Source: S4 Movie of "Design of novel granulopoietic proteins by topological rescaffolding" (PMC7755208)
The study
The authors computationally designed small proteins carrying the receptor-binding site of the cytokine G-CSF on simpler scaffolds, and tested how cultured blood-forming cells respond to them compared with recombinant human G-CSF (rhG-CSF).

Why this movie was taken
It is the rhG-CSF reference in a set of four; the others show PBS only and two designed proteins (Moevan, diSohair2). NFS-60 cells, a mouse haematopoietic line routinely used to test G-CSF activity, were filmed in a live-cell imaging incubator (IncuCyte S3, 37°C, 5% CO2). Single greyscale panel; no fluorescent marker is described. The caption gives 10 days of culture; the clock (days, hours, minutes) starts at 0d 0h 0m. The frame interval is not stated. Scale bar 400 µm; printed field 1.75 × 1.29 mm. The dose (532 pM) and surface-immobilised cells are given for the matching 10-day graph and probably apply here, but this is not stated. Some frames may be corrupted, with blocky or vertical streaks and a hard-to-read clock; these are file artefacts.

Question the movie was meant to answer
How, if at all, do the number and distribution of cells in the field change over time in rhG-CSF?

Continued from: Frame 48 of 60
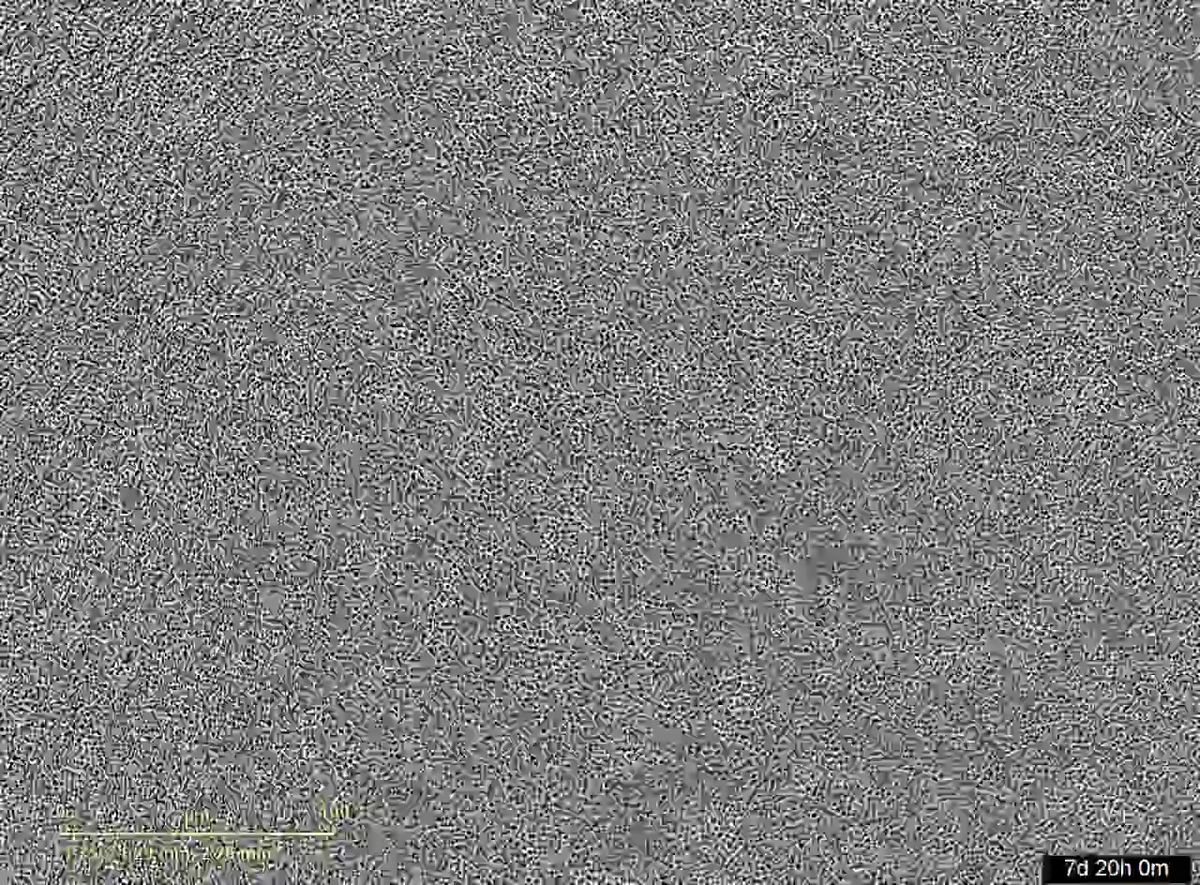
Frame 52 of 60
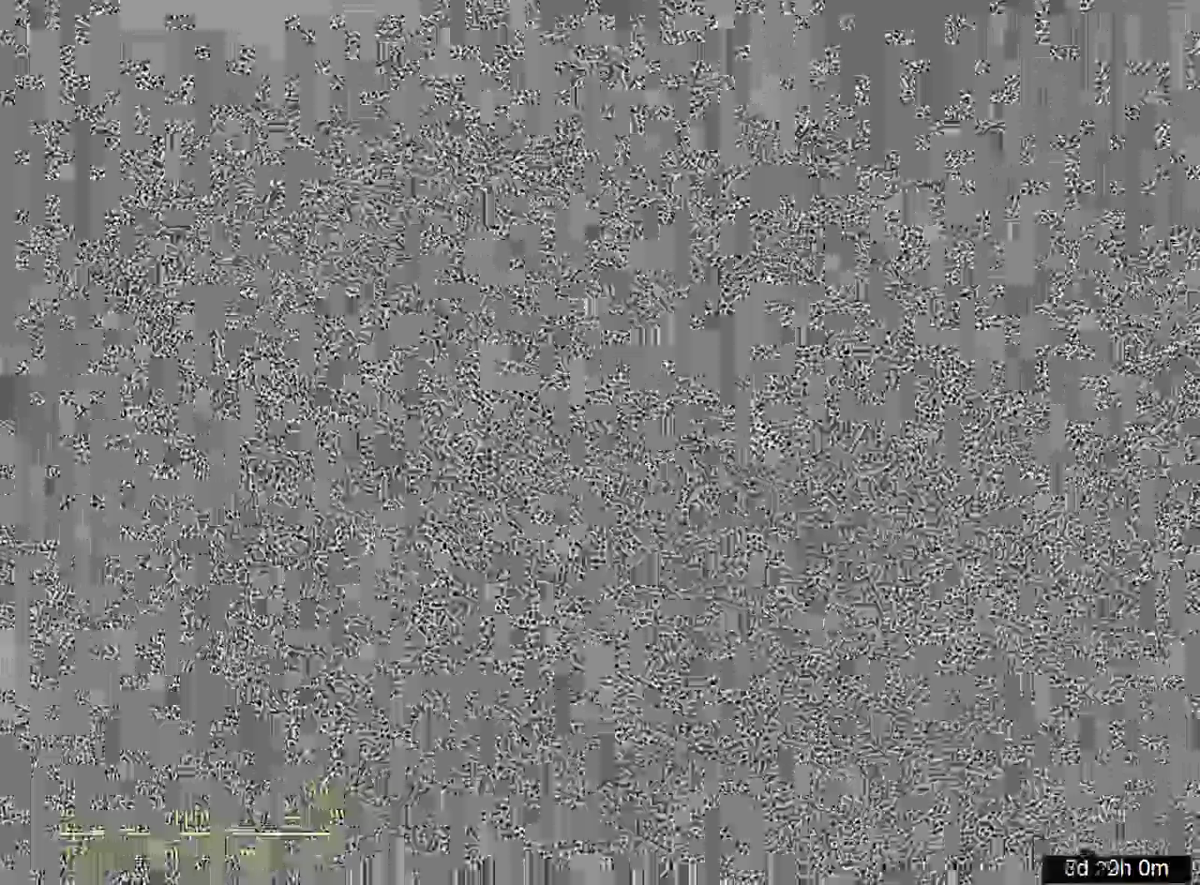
The NFS-60 population shows no biological change that can be trusted over these roughly 16 h. The clock is garbled, but regular 4 h steps put this view near 8 d 12 h. The flat patches spread over much of the field along a rigid block grid, so they are file corruption rather than cells detaching or dying. Partway through, the sheet takes on a finer, slanting texture that disappears again within hours. Crowded round cells are unlikely to align across the whole field and then return to their former pattern so fast, so this is probably also a decoding error, not collective movement or elongation.

The cell-scale texture surviving between the patches is compatible with a retained dense layer, but much of it may be old detail carried forward. The last usable evidence that cells still occupied the field under rhG-CSF is therefore 7 d 20 h; survival, cycling and scattered loss since then remain unknown.

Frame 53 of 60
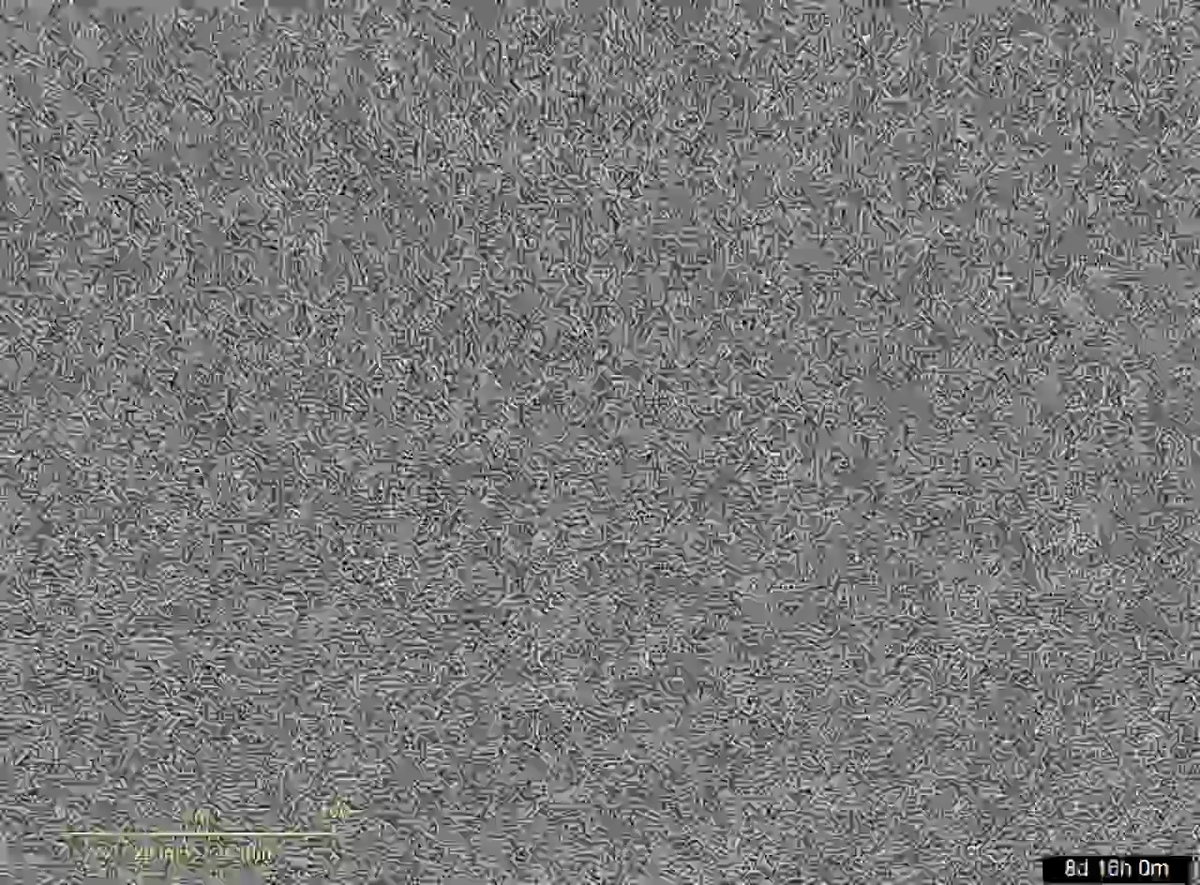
The NFS-60 cells probably still cover the whole field at 8 d 16 h, with no sign that the population has collapsed or detached. Fine, dense texture again fills the areas that were flat 4 h earlier, too fast for cells to have vanished and regrown, so those blanks were file damage. No broad clearing like those of the first three days is evident. This tentatively extends the evidence for occupancy beyond 7 d 20 h, but it is weaker than a sharp view because single round bodies cannot be followed.

The streaks run mostly upright in one part of the field and sideways in another, which fits compression better than cells elongating or aligning. Small smooth patches among them cannot be read as gaps or dead cells.

A retained layer would fit continued rhG-CSF survival signalling, but viability, cell size and cycling remain unreadable, and dead cells could be held in place.

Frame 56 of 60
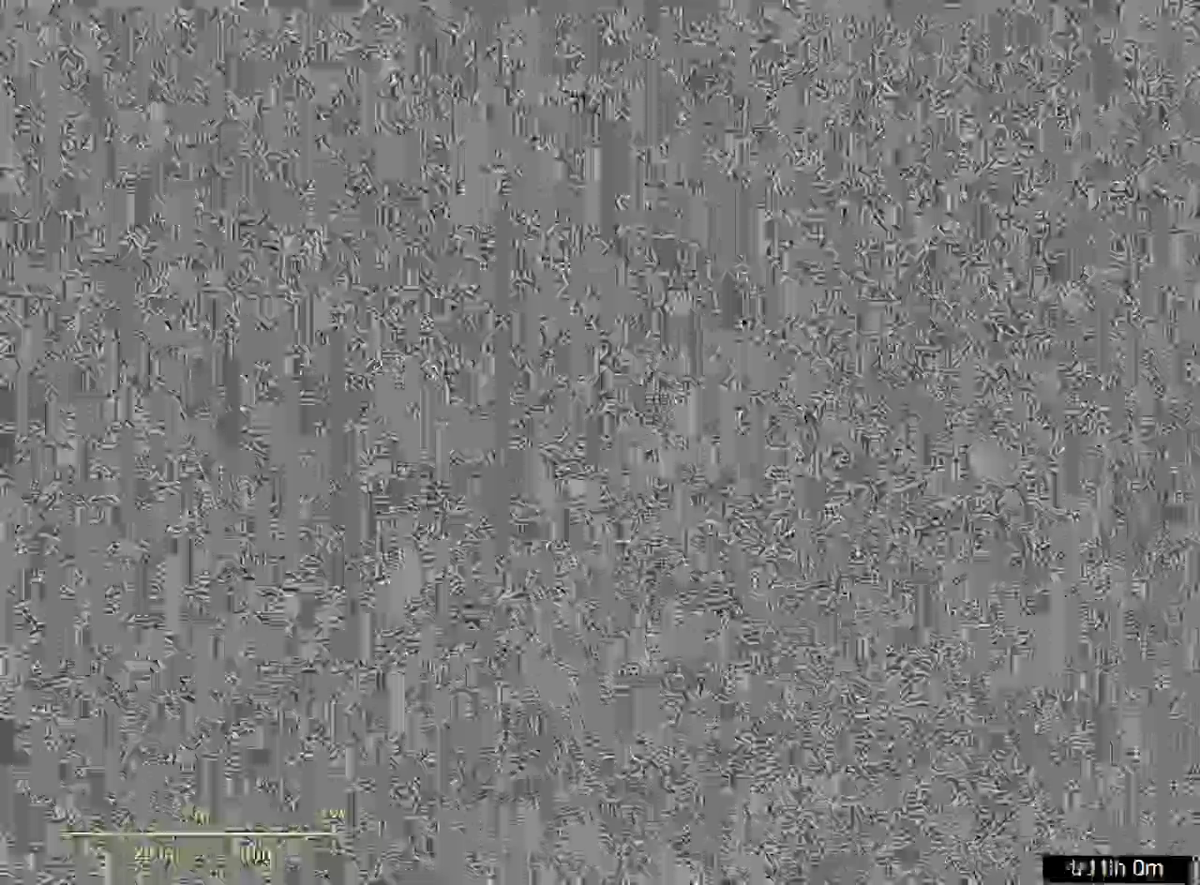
The NFS-60 population shows no biological change that can be read over this interval, which is about 12 h if the regular 4 h steps hold (the clock is garbled; expected 9 d 4 h). The flat areas that spread through the sheet are upright and square-edged and follow a block grid, so they are file corruption rather than cells detaching or dying. The last two views are nearly identical, patch for patch, so much of the remaining texture is probably carried forward and says little about the cells at this time.

Sustained rhG-CSF receptor signalling could still be keeping the crowded cells alive. Late decline from nutrient depletion is equally possible, because shrinkage, debris or small gaps would be hidden here. The tentative evidence for a retained layer therefore stops at 8 d 16 h, and cell number, viability and cycling since then are unknown.

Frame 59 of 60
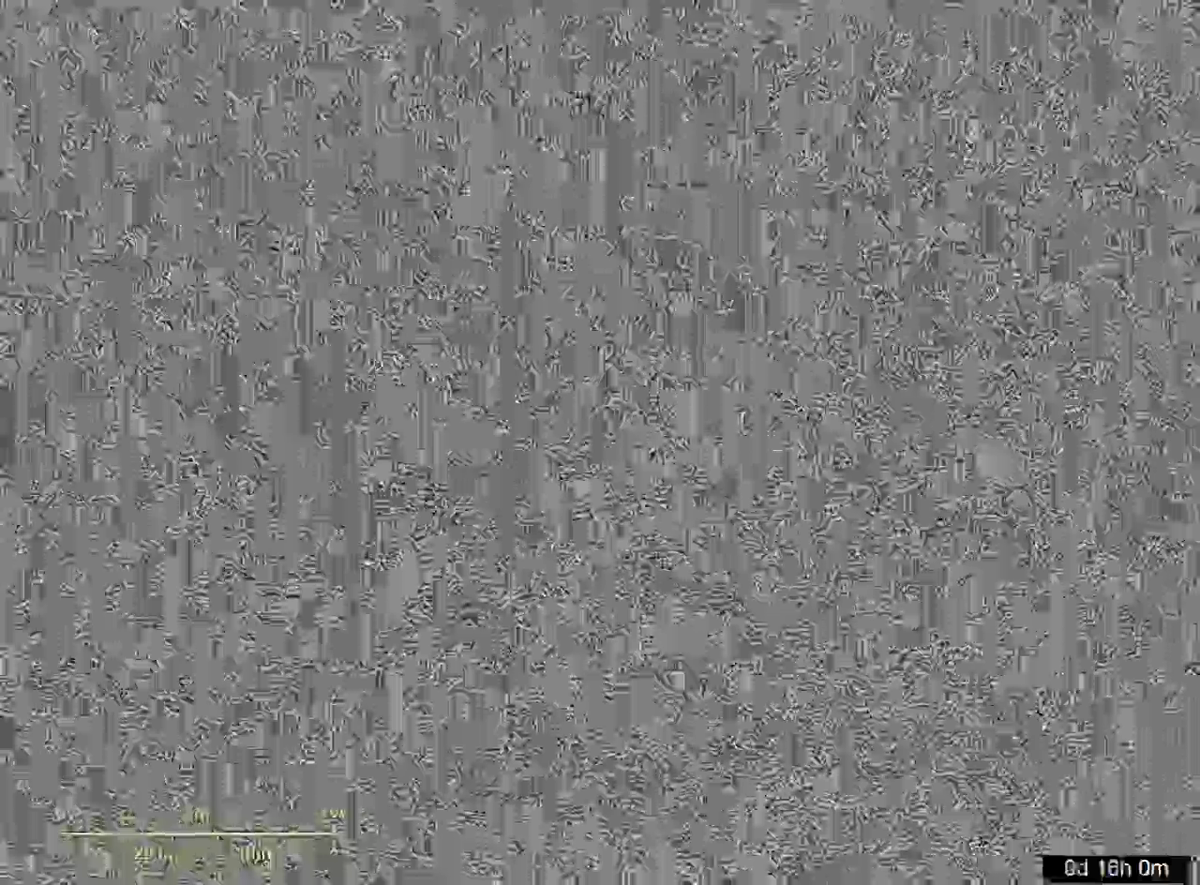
The NFS-60 population shows no biological change that can be read over these last 12 h or so. The clock looks like 0d 16h, but its damaged first digit is probably a 9, since 9 d 16 h fits the regular 4 h steps. The block-edged flat patches stay in nearly the same places, and the texture between them softens and then sharpens again within 4 h, so this is file damage rather than cells thinning, moving or recovering.

As the culture nears day 10, the cells' answer to rhG-CSF therefore rests on the earlier views: a 12 h lag, growth from about 16 h, closure of the surface by roughly 3.5 days, and a retained dense sheet to 7 d 20 h, tentatively 8 d 16 h. Sustained receptor signalling could still be supporting survival, but crowding and nutrient depletion could equally have slowed cycling or begun killing cells. This view cannot decide between them, nor show any late fall in number.

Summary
NFS-60 cells need a cytokine to survive and divide. From other work, G-CSF activates its receptor's JAK kinases and, through them, STAT, Akt and MAP-kinase signalling (PMC2561048); none of this was imaged here. The cells began as a sparse, uneven single layer, and their number stayed flat for about 12 h while they gathered into clusters. Tapered cells became rounder and fuller by 16–20 h, numbers rose from about 16 h, and they had roughly doubled by 32 h. Cells filled clearings from their edges, reached near-confluence at 2 d, left only remnants at 2 d 20 h, and closed the surface between about 3.5 and 4 d. Local division probably drove most of this, although single mitoses were not resolved. As the sheet closed, cell spacing fell from about 13 µm at 32 h to about 10.4 µm at 3 d 12 h, then hardly changed, reaching about 9.8 µm by 6 d 8 h. The dense sheet persisted without visible collapse to 7 d 20 h, tentatively 8 d 16 h. File corruption hides later changes. Crowding or nutrient depletion may have slowed cycling after closure, but this could not be seen.

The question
The movie answers partly. Cell number rises strongly in rhG-CSF, and the distribution changes from scattered, uneven groups to a continuous, evenly crowded sheet, with initially dense areas filling first. Frames 1, 9, 13, 18 and 22 show this clearly. Frames 30, 36 and 39 show the sheet retained, and frames 44 and 48 support this less sharply. After closure, cover saturates, so growth, arrest and balanced division and death look alike. Frames 45, 52, 56 and 59 cannot show cell number, so the day-10 outcome is unknown. In the PBS movie, cells shrink, do not multiply and fall in number by about a fifth between 4 h and 6 d 8 h, so the expansion here very probably depends on rhG-CSF. Those PBS cells largely stay in place, so a retained sheet is not proof of survival. The diSohair2 and Moevan cultures also expand, more slowly, but they started with fewer cells, and one field each cannot rank the proteins' potency.

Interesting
1. Tapered cells largely become round, and cells gather into clusters, before numbers rise. In PBS, cells hardly rearrange after 4 h, so active crawling under rhG-CSF is possible, though looser attachment or drift could also explain it. I am fairly sure of the changes, but not their cause. Imaging every 10 min with a FUCCI cell-cycle reporter, with and without G-CSF, would test it.

2. From about 32 h, large clearings keep their positions and fill from their edges, so daughters probably stay near their parents and push neighbours outward. I am moderately confident; short-range crawling may contribute, and during the first half-day the arrangement was far less fixed. Tracking a sparse mixture of fluorescently labelled cells, with and without surface immobilisation, would separate division from migration.

3. Cells tighten their packing while the surface closes, then nearly stop once spacing is about 10 µm, while scattered bright clusters remain. Division may slow, or daughters may start a second layer; slight shrinkage or compression could explain the small later change. I am fairly sure of the tightening to 3 d 12 h and unsure of layering. Confocal stacks with a nuclear dye, EdU and annexin V, plus medium replacement, would distinguish stacking, arrest and death.

